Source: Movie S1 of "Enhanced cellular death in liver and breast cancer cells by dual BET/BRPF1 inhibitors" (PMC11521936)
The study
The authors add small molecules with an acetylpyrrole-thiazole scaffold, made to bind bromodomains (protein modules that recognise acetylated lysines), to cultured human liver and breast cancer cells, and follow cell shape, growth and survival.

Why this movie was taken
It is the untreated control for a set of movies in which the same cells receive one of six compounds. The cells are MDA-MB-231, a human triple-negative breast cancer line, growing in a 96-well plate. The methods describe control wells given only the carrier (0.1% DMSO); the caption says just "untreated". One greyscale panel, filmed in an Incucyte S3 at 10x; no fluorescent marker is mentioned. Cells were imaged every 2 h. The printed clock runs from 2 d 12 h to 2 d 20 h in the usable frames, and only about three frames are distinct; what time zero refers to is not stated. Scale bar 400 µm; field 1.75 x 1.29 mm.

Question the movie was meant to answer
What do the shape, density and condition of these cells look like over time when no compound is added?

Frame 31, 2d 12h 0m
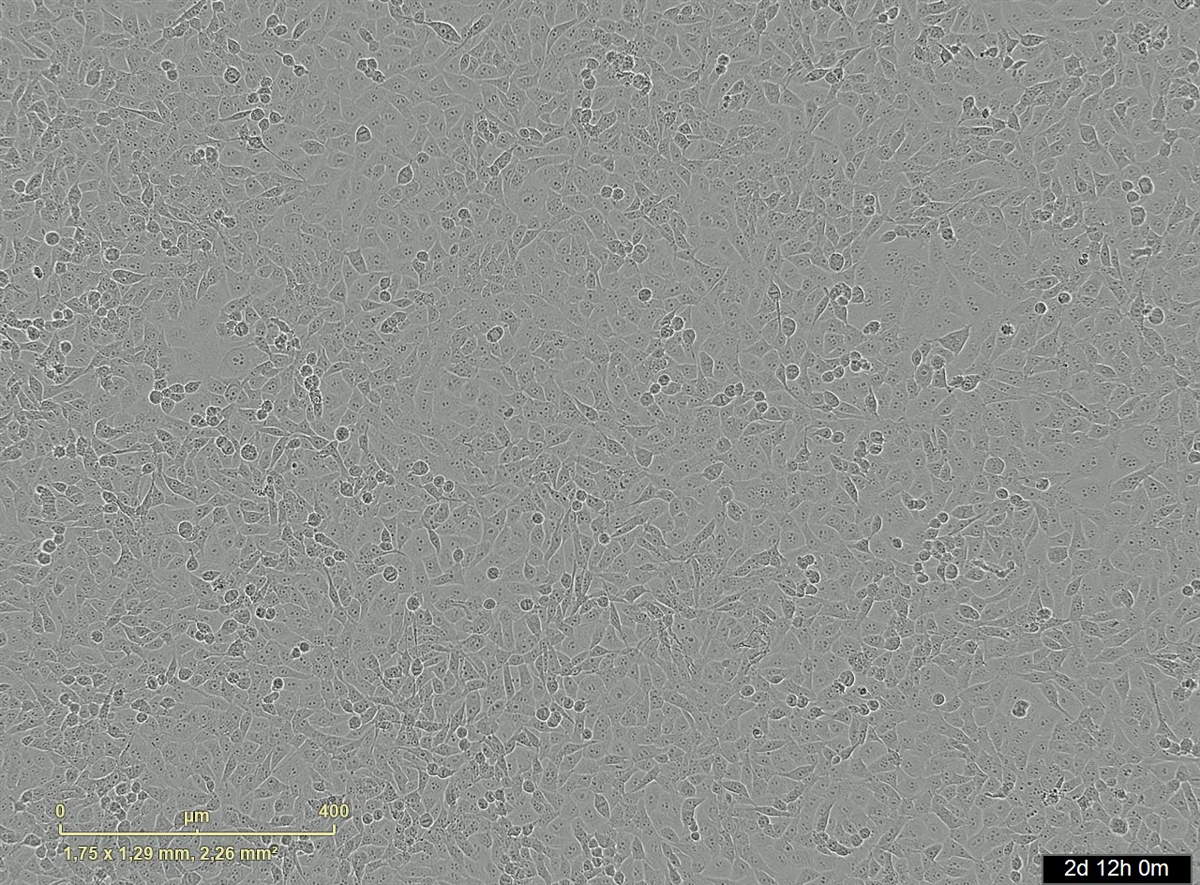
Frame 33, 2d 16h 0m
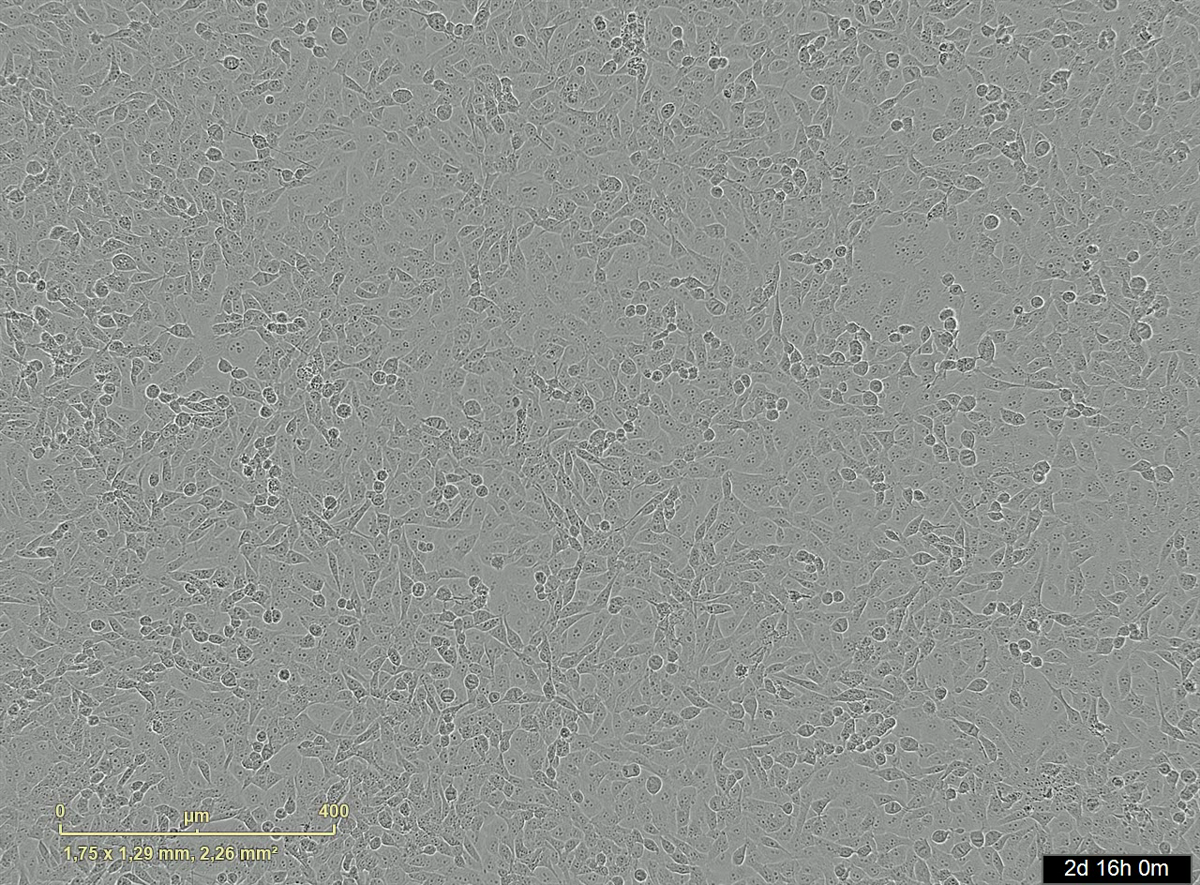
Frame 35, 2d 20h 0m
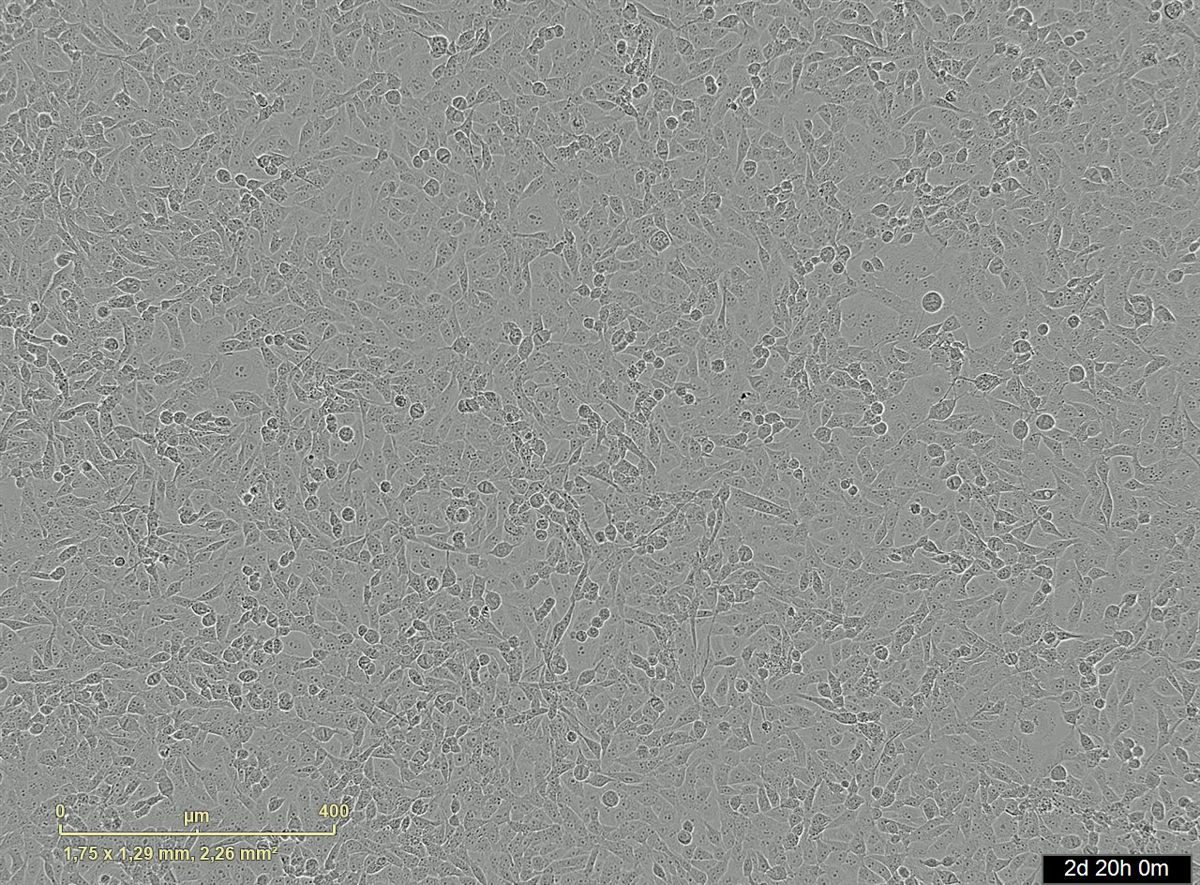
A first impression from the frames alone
An untreated giant, probably polyploid cell rounds up and respreads, and an outsized rounded cell with a plate-like band later appears in the same patch. Seen in frames (earlier notes): a giant flat cell with a large nucleolar cluster gives way to a giant sphere at 2 d 6 h, and by 2 d 8 h the same place holds flat cytoplasm with several nucleolar groups. Seen in the last frames: at 2 d 16 h the patch carries a broad field of nucleolus-like dots, and at 2 d 20 h an isolated rounded cell much larger than most others sits there with a plate-like band. Established knowledge: giant polyploid cells occur in this line but are described mostly after drug or hypoxia-like stress, and mitotic slippage or failed cytokinesis leaves several nuclei in one cytoplasm. Inference: giant cells in the untreated well may still enter mitosis and either fail to divide, as multinucleate cells, or divide. This matters for the study because giant cells seen under a compound could not be credited to it without counting this baseline. Continuity of one cell from 2 d 6 h to 2 d 20 h is not shown.

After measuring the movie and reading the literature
An untreated giant cancer cell rounds up, respreads
In the untreated control, one giant breast cancer cell with many nucleolus-like dots became a sphere about five times the usual volume in one frame and was flat again two hours later, possibly after an abnormal division; the large round cell seen later in the same patch is a different, neighbouring cell.

What cannot be tested comes first: the movie has no chromatin or membrane marker and one frame every 2 h, so mitosis, number of nuclei and ploidy are inferred, and everything below rests on one cell.

The first reader joined two events in one pale patch. One is real; the other belongs to a different cell. The movie is readable throughout: 35 distinct frames and a duplicated last one. A thin, very wide cell with a cluster of about a dozen nucleolus-like dots sits in the patch from about 22 h to 2 d 4 h. At 2 d 6 h the flat cluster is gone and a sphere stands in its place, 37.9 um across; 170 other round cells have a median of 21.9 and a maximum of 29.2 um. Two hours later the place holds flat cytoplasm again with two nuclear groups about 46 um apart.

The best reading is that this giant went through mitosis (about 70%). Against it, the sphere shows no plate, although other large round cells in this well do, and the only other sphere of this size, under compound 3, fragmented. So 1 of 2 such spheres respread and none of five other movies repeats the event; four of those were sampled in only 11 frames.

Whether it divided is open. At 2 d 20 h two large territories are separated by a visible border, which leans towards two giant daughters rather than one respread cell. But ordinary nuclei already lay below the sphere, the lower group cannot be followed securely, and the dot counts of the two groups drop sharply at a stricter threshold.

The round cell with a plate at 2 d 20 h is not this giant. It appears where a tracked neighbour contracted one frame earlier, while the giant is still flat beside it, and its 27.7 um is at the top of the normal range.

A 27.7 um round cell with a C-shaped plate at 18 h may be how the giant arose, but overlap makes this a suggestion only. The compound 2 well held a giant at time 0, which supports the reader's caution that giants can predate treatment; rates were not measured.

The source paper's passages, Figure 1 and supplement text say nothing of giant cells. The nearest opened paper, PMC9957731, shows labelled ovarian carcinoma giants doing this; in this line it is described after drugs. What remains is one unlabelled, untreated example: a new case of a known kind.

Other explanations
1) Stress rounding or transient detachment without mitosis: for, no plate, and the compound 3 sphere of the same size went this way (1 of 2); against, this one respread with rearranged nuclei; 0.2. 2) Floating or overlying cell landing on the flat one: for, small round cells do sit on the giant at f25-27; against, the flat cluster is absent in f28 and no source cell of that size is seen, though an opaque sphere could hide a nucleus under it; 0.1. 3) For the lower territory only, overlap of ordinary flat neighbours: nuclei already lie at x 890-905, y 305-325 in f28 and groups of 3-5 dots fill the lower area at f33; 0.4. 4) Last round cell is the same giant: rejected, since the giant is still flat at f35 and the round cell replaces a tracked neighbour. 5) Splice or duplicate: only f36 is a duplicate.

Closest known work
Nearest: PMC9957731 (opened, passages): live imaging of ovarian carcinoma giants entering multipolar endomitosis and becoming multinucleate giants again. Same event class; differs in cell type, organoid and 2D setting, and has chromatin and membrane labels. PMC2669054 (opened): time-lapse of myxofibrosarcoma lines in which most multinucleate cells arise by division without cytokinesis, without any drug mentioned in the passages; matches the proposed origin. PMC9960874 (opened): MDA-MB-231 giants through mitotic slippage, after doxorubicin. PMC11354328 (opened): MDA-MB-231 giants on live imaging, after fludioxonil. PMC4690326 (opened): MDA-MB-231 giants and daughters after cobalt chloride. PMC5343895 (opened): irradiated mutant-p53 lines including MDA-MB-231 form viable giants. PMC13325660 (opened): spontaneous multipolar mitosis, shown in MCF10A in the passages read. PMC4221723 (opened): MDA-MB-231 3D time-lapse, nothing on giants in the passages. Left as new: only one untreated MDA-MB-231 giant followed through rounding, without labels.

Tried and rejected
Frame-to-frame registration was uninformative (correlation near 0). A first circle detector gave no output; a second counted many small dots as radius-5 cells, so candidates were restricted and large ones re-measured by edge profile. The detector misses some: it did not list the f35 or f10 cells at radius 10 or more, so it is not used for rates. Dot counts depend on threshold and disc, and at f35 pick up cell borders. Rates of giants between wells were not compared: one field each and very different densities. The idea that the f35 round cell is the same giant was rejected. Nucleus number could not be scored.

